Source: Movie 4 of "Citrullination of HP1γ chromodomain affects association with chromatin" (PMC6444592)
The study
The authors examine citrullination, a modification that removes the positive charge of arginine, at R38 and R39 in the HP1γ chromodomain. They track single HP1γ molecules in live cells, wild type or mutant, cultured with or without LIF, the factor that keeps the cells pluripotent.

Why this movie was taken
It is the mutant, LIF-free condition of a four-movie set. E14 cells stably express mEos3.2–HaloTag–HP1γ R38/9A (both arginines changed to alanine to imitate citrullination) and had no LIF for 72 h, to induce differentiation. Sparse HaloTag–JF549 dye, excited at 561 nm, marks only some of the tagged molecules. One greyscale panel. The caption gives 1000 frames at 500 ms; the file has 1000 frames but only about 500 distinct ones, so its real duration is uncertain. The long exposure is meant to blur out diffusing molecules. About 156 nm per pixel if not rescaled; no scale bar or clock.

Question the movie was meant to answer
How long do individual mutant HP1γ molecules stay in place in cells without LIF?

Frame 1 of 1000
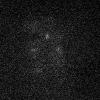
HP1γ is a chromatin reader in the nucleus of this embryonic stem cell. From other work, its chromodomain grips histone H3 methylated at lysine 9, while its chromoshadow domain pairs it with another HP1 and recruits partner proteins. Each grip is weak, so HP1 molecules normally alternate between diffusing through the nucleus and pausing on chromatin. Here R38 and R39 are alanines, which removes two positive charges as citrullination would, though alanine does not copy citrulline's shape. The cell has also been without LIF for 72 h, when differentiating cells generally reorganise their heterochromatin. The experiment asks whether the mutant still holds its sites for long under these conditions.

At this moment a few mutant molecules appear to be held in place: one compact JF549 spot stands out, with two fainter candidates lower in the same dim area, probably the nucleus. A molecule must stay almost still during the long exposure to form such a spot; the surrounding haze probably combines diffusing molecules, out-of-focus ones and cell background. One frame shows occupancy, not dwell time. When a spot later vanishes, unbinding, dye bleaching and drift out of focus will all be possible. Unlabelled HP1γ is invisible, so empty regions need not lack the protein.

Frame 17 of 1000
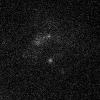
The mutant HP1γ stays at two neighbouring sites while most other positions turn over, so at least some R38/9A molecules can still be held, probably on chromatin. The original bright JF549 spot resolves into a close pair, roughly 0.6 to 0.7 µm apart, and both members recur at their own fixed positions throughout the interval. Two molecules held side by side fit this best, although quick replacement could keep either site occupied. The blur that builds beside them probably comes from molecules moving locally or lying out of focus.

Elsewhere, one of the two fainter candidates is gone. The other is too weak to see in every frame, but averaged over the interval it leaves a faint disc with a brighter centre, as a held molecule at another depth would. Two other spots came and went on one side. A compact spot lower in the nucleus, faint at first, is now the brightest, suggesting a newly held molecule or one coming into focus. The interval spans roughly 4 to 8 s, depending on whether frames are duplicated. Losing a spot still does not separate unbinding from bleaching or movement out of focus.

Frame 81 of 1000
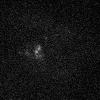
The mutant HP1γ shows two behaviours: brief stops at most sites and steady occupancy at the neighbouring pair. The brighter member keeps its position and a roughly constant JF549 brightness, then disappears between one distinct frame and the next, about 15 to 30 s after the start. A single step from a steady level fits one molecule that either let go or bleached. Its dimmer neighbour is still in place afterwards, so loss of focus across the field does not explain the event. Signal near the lost site shifts for a few frames after, probably from other molecules passing.

R38/9A therefore does not rule out lengthy retention. By contrast, the lower spot faded within about 1 to 2 s, and another toward one side lasted only about 1.5 to 3 s. Bleaching could explain either loss.

An irregular, elongated patch now occupies an area that held mostly haze shortly before. Probably several molecules lie close together, or one moved and paused during the exposure; a lasting HP1γ-rich domain is not shown.

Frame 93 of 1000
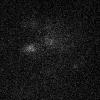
The mutant HP1γ makes one short, firm hold here while the dimmer member of the original pair stays bound-looking at its own site. The irregular patch collapses into one compact JF549 spot almost at once. This fits a molecule that settled on chromatin after moving, and argues against a lasting HP1γ-rich domain, though a different molecule could have arrived. The spot stays within about 0.5 µm for about 1.5 to 3 s while dimming, joined at the end by several fainter spots, and is then lost. Because the long-held neighbour remains sharp, a focal shift of the whole field is unlikely. A single dye usually bleaches in one step, so the dimming suggests movement in depth, release partway through an exposure, or more than one dye at the start.

After a moment with only faint haze, a broad signal appears nearby and lasts into the current frame, joined by a weaker diffuse patch. A freely diffusing molecule would probably smear much more widely during the exposure, so the broad signal is either locally confined HP1γ or a held molecule at another depth.

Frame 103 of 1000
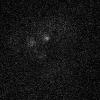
The mutant HP1γ combines one steady hold with restless local signal beside it. The broad JF549 signal stays put at first, then gives way to a compact spot slightly off its centre and another nearly 1 µm away, and 1 to 2 s later only a diffuse patch remains nearby. One reading is a molecule that catches on chromatin and is released, as expected if each grip is weak; a second one arriving would look much the same.

A bright compact spot now stands out beside that patch. It lies over the site that has held a dim spot since the start, and is two to three times brighter than that spot's usual level. A second molecule has probably stopped within the same small region, or the held one and a passing one overlap in this exposure. It is therefore not a newly occupied site, and the underlying hold has now lasted about 25 to 50 s. A faint spot across the nucleus held its position only briefly before disappearing. Steady occupancy next to such rapid change shows that both happen at the same focus.

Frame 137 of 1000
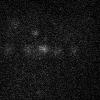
The mutant HP1γ turns over quickly at most positions through these roughly 8 to 17 s, but the dim spot of the original pair keeps its place and its size. The extra brightness over that site is lost within one distinct frame, leaving the steady spot behind, so the added molecule stopped only briefly. A much brighter, compact JF549 spot then appears close to the neighbouring diffuse patch and is gone within about 2 to 4 s of the interval's start. That fits a molecule briefly catching on chromatin, although passage of a molecule through focus would look similar.

Lower in the nucleus, signal recurs as a broad patch, then as compact spots at shifting positions. This could be one molecule moving between nearby sites or several taking turns, but not a single fixed hold.

Now several broad signals appear at once, the strongest near the centre. Since the long-held spot stays sharp, a focal shift of the whole field is unlikely. More labelled HP1γ is probably in view, moving locally or lying at other depths.

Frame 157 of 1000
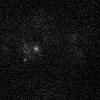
The mutant HP1γ shows local movement, a short hold and the continuing long hold together over these roughly 5 to 10 s. The strongest broad JF549 signal tightens into a compact spot, then appears as two close spots; the brighter one shifts step by step, and a bright spot now sits back between those positions. This fits one or two molecules hopping between nearby sites, or several taking turns, and not one fixed hold.

A smaller spot below them is different: once it appears it keeps its position for about 2.5 to 5 s and is still there, so this R38/9A molecule is probably held on chromatin. The dim survivor of the original pair also stays sharp in its old place, now about 40 to 80 s after the start.

The diffuse patch alongside stays broad throughout. With neighbours sharp at the same time, a focal shift does not explain it. It overlaps the faint disc seen around one fixed centre since the start, so part of it is probably a held molecule at another depth. Most outlying broad signals were lost early, through movement or bleaching.

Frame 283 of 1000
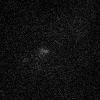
The longest sharp hold so far ends in this interval. The dim survivor of the original pair keeps one position and a steady JF549 brightness, then is lost between two successive distinct frames about midway through these roughly 30 to 60 s. It had been there since the start, so this site was occupied for about 55 to 110 s. Constant brightness followed by a single step favours one R38/9A molecule that released or bleached, rather than many taking turns.

Other stops are shorter. The small, apparently held spot below goes within about 1 to 2 s, and a faint one far to the side lasts about 6 to 12 s before disappearing. The bright signal between them keeps moving: it jumps, broadens, and reappears near its earlier place, which fits local movement with repeated catching, or different molecules taking turns. The faint disc beside it fades in the second half, so the molecule probably held at another depth is lost too.

Now a broad signal appears apart from these sites, probably another molecule, loosely confined or out of focus. A very faint patch lies where the small spot had been, too weak to count as rebinding.

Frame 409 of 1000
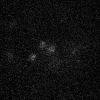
The mutant HP1γ turns over throughout this interval of roughly 30 to 60 s, with holds of only a few seconds and none like the long ones before. The broad JF549 signal is lost within about 3 to 6 s. A compact spot then stays in place for about 2 to 4 s well away from it. Later one sharp spot appears for a single exposure, and another keeps its position for about 3 to 6 s before vanishing in one step. These are probably brief holds on chromatin, though bleaching could also end them.

A faint, broad patch lower in the nucleus takes shape partway through and keeps roughly the same position, which suggests HP1γ retained at another depth rather than a molecule passing.

Bright signals return at the end, and now three compact ones stand out, two close together near where the broad signal began. The third has already been in place for about 1.5 to 3 s. Bleaching has therefore not exhausted the labelled pool: fresh molecules are probably diffusing into focus and catching on chromatin. The recurrence supports a neighbourhood with many usable sites, but chance arrivals remain possible.

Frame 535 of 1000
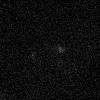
The three mutant HP1γ signals that stood out part ways at different times. The close pair merges into one broad, bright signal that shifts sideways and is gone within about 3 to 6 s, as expected for molecules that were moving locally rather than firmly held. The third keeps its position until about 3.5 to 7 s into the interval, so this R38/9A molecule was probably held for about 5 to 11 s in all. Because they do not go together, a focal shift is a poor explanation; release, movement or bleaching fits better.

For much of these roughly 30 to 60 s the labelled HP1γ gives few bright spots. A spot shows once within about one spot-width of the lost third site, hinting at reuse but equally possible by chance. A few faint patches, including the broad one lower in the nucleus, keep roughly fixed positions behind this sparse traffic, so some HP1γ is probably retained at other depths.

Near the end, bright JF549 signal returns close to the former pair and shifts for a few frames. Now one compact spot stands out there, probably a molecule that has just stopped. Labelled molecules still arrive.

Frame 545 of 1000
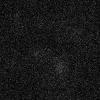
The mutant HP1γ goes from an apparent stop on chromatin to loose signal, and no compact JF549 spot keeps its place through these roughly 2.5 to 5 s. The bright spot that looked newly held broadens into an elongated patch within about 0.5 to 1 s, so any hold ended quickly. A smaller compact spot then shows briefly beside the old site while diffuse signal lies on its other side. The spot is soon lost, and the diffuse signal ends as a wide, faint patch lower in the nucleus.

This fits a molecule released from a weak grip and moving locally, with another, or the same one, pausing briefly nearby. Bleaching alone would dim the spot without spreading it, but a focal shift could broaden it, and different molecules could supply the successive patches.

The tiny spot near the former third site also blurs and shifts, then is lost; the faint patch now nearby is too weak to show rebinding.

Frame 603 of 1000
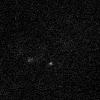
The mutant HP1γ alternates between moving and stopping in the central neighbourhood over roughly 15 to 30 s, and two of the stops look like genuine short holds. At first a compact JF549 spot changes place at nearly every step, once by about 2 µm, which fits a mobile molecule that pauses only briefly, or several taking turns. Next a sharp spot appears and stays at one position with steady brightness for about 2 to 4 s, so this R38/9A molecule was probably held on chromatin. It vanishes as a brighter spot appears about one spot-width or slightly more away for a single exposure; a different molecule may have arrived, or the first was released and moved.

Signal then shifts for a few frames, and a second sharp spot settles farther off. It keeps its place for about 2.5 to 5 s, brightening and then spreading, consistent with a hold that loosens, or with movement in depth. Several spots follow in quick succession. Now a compact spot lies well away, with an irregular patch to one side that has been near its place for about 1 to 3 s.

Labelled HP1γ still arrives, so bleaching has not emptied the pool, but no hold spans the interval.

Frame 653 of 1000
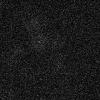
One mutant HP1γ signal becomes fixed at another depth during these roughly 12 to 25 s, while the sharp molecules in focus stop only briefly. The earlier compact spots shift and are lost within about 1 to 2 s. A bright JF549 spot then stays near one place for about 2 to 4 s, with smaller spots beside it coming and going.

As that spot disappears, a faint broad signal takes over nearby and remains to the end, about 7 to 14 s. Averaged over time it is a ring about 0.8 µm in radius around a bright central point, the pattern of a point source held out of focus. It keeps its centre and brightness, so it is probably HP1γ bound above or below the focal plane, not a molecule wandering through a domain.

Beside it, a spot with a halo sharpens into the brightest signal of the interval and stays within roughly 0.6 µm for about 4 to 8 s, with a dim spell near the end. A faint, displaced streak follows, which fits release and local movement. The field-wide rise in background now is equal outside the cell, so it reflects display contrast, not HP1γ release.

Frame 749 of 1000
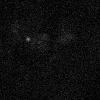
The out-of-focus mutant HP1γ stays fixed in the centre through all of these roughly 24 to 48 s, while molecules in focus roam or stop briefly around it. The central haze is the same ring with a bright middle, and its centre moves by no more than about 0.2 µm. Brightness varies mainly when other signals cross it. This is best read as one or a few molecules held at another depth, so it counts as long occupancy even though it is never a sharp JF549 spot. Its constant size also argues that focus is stable.

Sharp spots come and go beside it. One well to the side is seen in nearly every distinct frame for about 5 to 10 s, yet it keeps changing position within a region just over 1 µm across. That fits a molecule that stays local while catching and releasing, rather than one fixed hold, though several could take turns. Others, including a close pair across the centre, last only one or a few exposures.

Now a bright spot marks another molecule, probably just caught, on the same side as the roaming one but clearly off its last positions. Nearby chromatin may be reused, not the same site.

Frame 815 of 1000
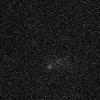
One long mutant HP1γ occupancy ends as another begins. The bright JF549 spot to the side is gone by the next distinct frame, within about 0.5 to 1 s. The ring in the centre keeps its place and brightness for nearly the whole interval, briefly overlaid by a passing signal, then is lost within one to two distinct frames close to the end. It had been there for about 45 to 95 s. Such an abrupt end after steady signal suggests release or bleaching of one or very few dyes, since slow dispersal would be gradual.

Below the centre, a faint broad signal recurs first, then turns abruptly into a compact spot, which keeps its position within a spot-width and is still there about 6 to 12 s later. An R38/9A molecule is probably held on chromatin; it may have been loosely present nearby, out of focus, before it caught. Signal beside it at times is probably another molecule.

A second sharp spot above it lasts about one exposure, so dwell times clearly differ between molecules. The raised background now reflects display contrast.

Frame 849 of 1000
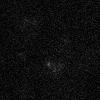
The mutant HP1γ keeps a small patch of chromatin below the centre occupied over these roughly 8 to 17 s, but probably at two neighbouring sites in turn. The held JF549 spot keeps its place for about 1.5 to 3 s, then falls between one distinct frame and the next. Within another 1 to 2 s a dimmer spot is present about 0.4 µm away, roughly one spot-width, and it is seen at that position for the rest of the interval. Either the first molecule was lost and a second, already faintly present, remained, or one molecule released and caught nearby.

The second spot varies in brightness and sometimes nearly merges with diffuse signal on one side, but it never clearly leaves. A steady hold slightly out of focus fits this at least as well as repeated catching. Counting the previous interval, the patch has been in use for roughly 15 to 30 s. The diffuse signal alongside is probably loosely confined or out-of-focus HP1γ.

One faint compact spot well to the side recurs for about 2 to 4 s late in the interval, then leaves at most a trace, so that stop was brief.

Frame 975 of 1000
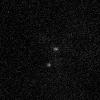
The mutant HP1γ stays at one small patch of chromatin below the centre throughout these roughly 30 to 60 s. The JF549 spot is present at a nearly fixed position for the first third, then dims to about half for roughly 5 to 11 s without reaching background, and recovers in place. Movement in depth of a retained molecule fits this dip, though loss and replacement at the same cluster of sites would look similar. Near the end it becomes nearly twice as bright and sharper within one distinct frame. Coming into better focus could do that, and so could a second molecule stopping at the same patch, so the whole stay cannot be given to one molecule. With the earlier intervals, the patch has been in use for roughly 45 to 90 s.

Elsewhere, stops look brief. Several signals appear together midway, and the brightest spot of the interval follows near one of them for about 1.5 to 3 s. Another spot farther off shows only once. A bright spot now lies near the strongest of those lost signals, displaced by about one spot-width, suggesting a new arrival. Labelled molecules are still available this late.

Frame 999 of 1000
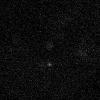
One mutant HP1γ molecule is probably held on chromatin below the centre through these roughly 6 to 12 s, while the others stop only briefly. Its JF549 spot is sharp in every distinct frame, shifting by less than its own width. It dims once near the end, then recovers in place. With no gap in the sampling, a retained molecule is the simplest reading, although very fast replacement remains possible. The patch has now been in use for roughly 50 to 100 s and is still occupied, so its full residence is unknown.

The bright neighbour leaves its place within about 0.5 to 1 s, with signal lying about 0.8 µm away for the next 1 to 2 s, which fits release and local movement. Several signals then appear above; two stay near their places for about 2.5 to 6 s before dispersing, and a separate compact spot shows only once. Since the held spot stays sharp as these are lost, a whole-field focal shift is unlikely; release, local movement or bleaching fits better.

R38/9A thus still permits rare long holds. Whether it shortens or lengthens dwell requires the other three conditions.

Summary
HP1γ reads chromatin through a chromodomain that, from other work, grips methylated H3K9 weakly, and HP1 binds heterochromatin transiently (PMC2701926). Here most R38/9A molecules that formed sharp JF549 spots lost them within seconds: about three-quarters of linked spots lasted one exposure and nine in ten fewer than four. A few sites behaved very differently. Two neighbours, 0.6–0.7 µm apart, were occupied from the start; one ended in a single step at frames 65–67 (about 15–30 s), the other at 217–219 (about 55–110 s). A ring-shaped signal at a fixed centre, about frames 625–811 (45–95 s), was probably HP1γ held out of focus; a fainter disc did the same until about frame 235. From frame 791 a patch below the centre was used for about 50–100 s and was still occupied at the end. Bright spots became about half as frequent by frame 300, perhaps through bleaching, then kept arriving. Each range reflects the uncertain frame duplication; the whole movie lasts about 250 or 500 s.

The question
This movie answers it partly. Most mutant molecules stay for seconds or less, with a few holds of tens of seconds or more. Short holds are clearest at frames 149–159 (3–6 s), 379–389 (3–6 s), 403–423 (5–11 s) and 565–571 (2–4 s). The best evidence for single retained molecules is the original pair: steady brightness, fixed position, one-step loss. The late patch shifted by 0.4 µm near frame 823 and nearly doubled in brightness near 961, so it may have held more than one molecule. Whole-field defocus is unlikely while long-held spots stay sharp. Bleaching can still end a long hold. In the wild-type LIF-free movie one sharp spot stayed lit for about 78–155 s, so dye loss need not explain the brief stops if illumination matched. Holds present at the start or end are cut off, and one cell gives no reliable distribution. Whether the mutation or LIF removal changes dwell time cannot be judged here.

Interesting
1. *Neighbouring sites.* The original pair stayed 0.6–0.7 µm apart, frame 103's bright spot fell on this already occupied region, and the late patch shifted by 0.4 µm. Clustered binding sites could hold several HP1γ molecules. Confidence is low to moderate, since chance could place a few sites together. Test by comparing all localisations with randomised positions, alongside a live H3K9me3 or DNA marker.

2. *Brief and long stops.* Few spots lasted between about 5 and 20 s, whereas several sites lasted far longer. Long holds could need a second contact, such as dimerisation through the chromoshadow domain or DNA binding. Confidence is moderate that stays vary widely, low that there are two classes. Test with time-lapse at several dark intervals to correct for bleaching, then add a dimerisation mutant.

3. *Broad signal that is not loose.* The central haze of frames 625–811 has a ring and bright middle at a fixed position, so it is probably held HP1γ at another depth. Counting only sharp spots would miss such holds. Confidence is moderate to high for defocus, moderate that it is one or a few molecules. Other broad signals move and may be locally confined; one sharp spot roamed just over 1 µm during frames 711–729. Test with fast exposures and three-dimensional tracking.

